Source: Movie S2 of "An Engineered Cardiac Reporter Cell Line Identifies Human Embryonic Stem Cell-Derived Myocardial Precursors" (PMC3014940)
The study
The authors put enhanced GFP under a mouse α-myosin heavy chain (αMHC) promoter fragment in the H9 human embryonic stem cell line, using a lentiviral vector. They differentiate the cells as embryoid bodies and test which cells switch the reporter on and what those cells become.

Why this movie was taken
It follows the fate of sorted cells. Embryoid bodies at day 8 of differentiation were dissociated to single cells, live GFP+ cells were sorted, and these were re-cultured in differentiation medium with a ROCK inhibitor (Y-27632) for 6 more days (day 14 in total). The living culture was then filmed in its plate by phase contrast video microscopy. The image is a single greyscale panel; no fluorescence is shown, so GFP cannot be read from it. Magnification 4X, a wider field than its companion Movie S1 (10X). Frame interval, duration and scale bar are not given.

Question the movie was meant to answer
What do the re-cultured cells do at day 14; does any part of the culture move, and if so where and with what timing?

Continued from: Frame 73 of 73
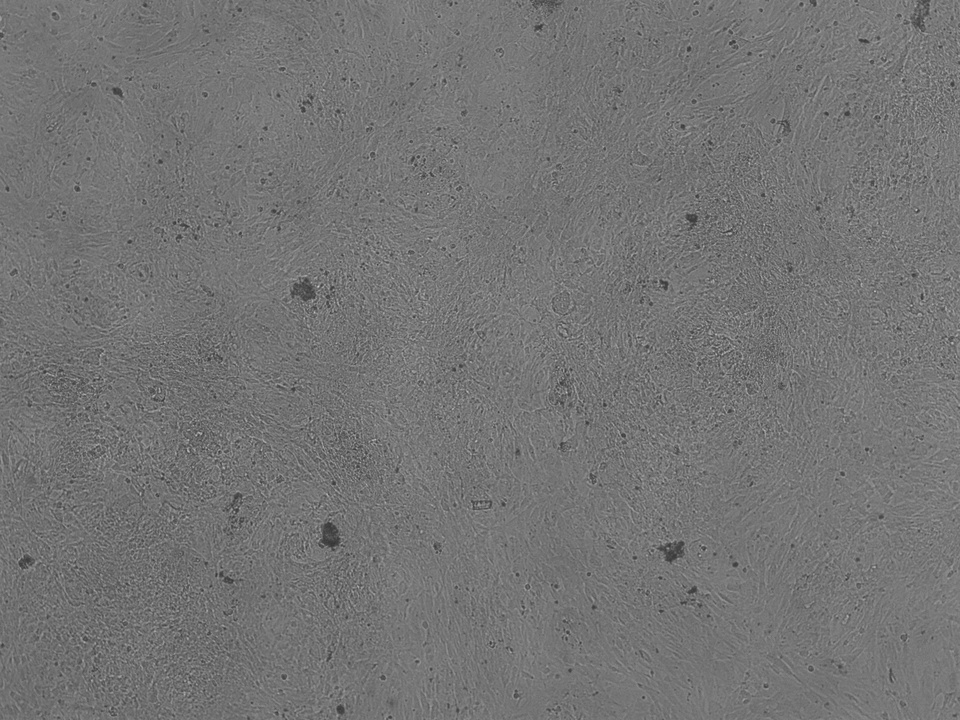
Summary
ΑMHC-GFP+ cells sorted at day 8 and re-cultured for six days form a crowded, attached layer at day 14 that beats spontaneously in several places. In working cardiomyocytes, an action potential admits calcium, the sarcoplasmic reticulum releases more, and myosin shortens the sarcomeres; gap junctions can then spread the beat.

Grainy, densely packed foci draw in toward their own centres and recoil, twelve times between frames 3 and 69, while the spindle-cell streams between them hardly move. The strongest focus is the compact patch beside the large dead clump; a broad band of dense cells lies on the opposite side of the field. Each twitch lasts one or two frames and the mean interval is six. The two sides share this rhythm with a delay of up to about a frame. The patch side leads at frames 39 and 52, and the band leads at 58, 63 and 68, when the interval shortens to about five frames.

Loose bodies drift steadily in the medium throughout, without recoil. Real times are unknown. If the cells beat about once a second, as single human embryonic stem cell-derived cardiomyocytes do (PMC3356329), the film spans roughly twelve seconds.

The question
The movie answers this well for movement. The re-cultured cells contract rhythmically in roughly ten or more foci that together cover a minority of the field. Beats fall around frames 3, 9, 15, 21, 27, 33, 39, 46, 52, 58, 63 and 69, with rest between. The foci keep one common rate but not exact synchrony: both sides are caught together at 27 and 46, and one clearly precedes the other at 39, 52, 58, 63 and 68. Repeated inward shortening with recoil, while other areas stay still in the same frames, rules out drift or compression as the cause. This strongly supports functional cardiomyocytes among the sorted cells or their progeny. The movie cannot show what fraction of cells are myocytes, what the still cells are, or the true rate, because there is no stain and no frame interval.

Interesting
1. The leading side switches late in the film (52 versus 58 onward) as the rhythm quickens. A faster pacemaker site may have taken over a coupled network, as shifting origins do in mouse cardiomyocyte cultures (PMC9541716), or two separate pacemakers may have slipped past each other. I am confident of the reversal and unsure of the cause. Faster voltage or calcium imaging, and a gap-junction blocker or a cut between the groups, would separate these.

2. Beating is confined to dense, grainy areas, while aligned spindle-cell streams stay still (all beats). The streams could be fibroblast-like or smooth-muscle-like progeny, sorting contaminants, or myocytes without organised sarcomeres. I am confident of the pattern, not the identity. Staining for troponin T, smooth-muscle actin and vimentin, with lineage tracing of single sorted cells, would test whether αMHC+ cells gave rise to several fates. Not every grainy area beats visibly, so packing alone does not mark myocytes.

3. A rounded, outlined structure sits in the sheet near the middle of the field and keeps its form from frame 1 to 73. It could be a small cyst, a residual cell cluster or one large flattened cell. My confidence is low. Confocal sections with nuclear, membrane and epithelial markers would show whether it has a lumen and which lineage it belongs to.

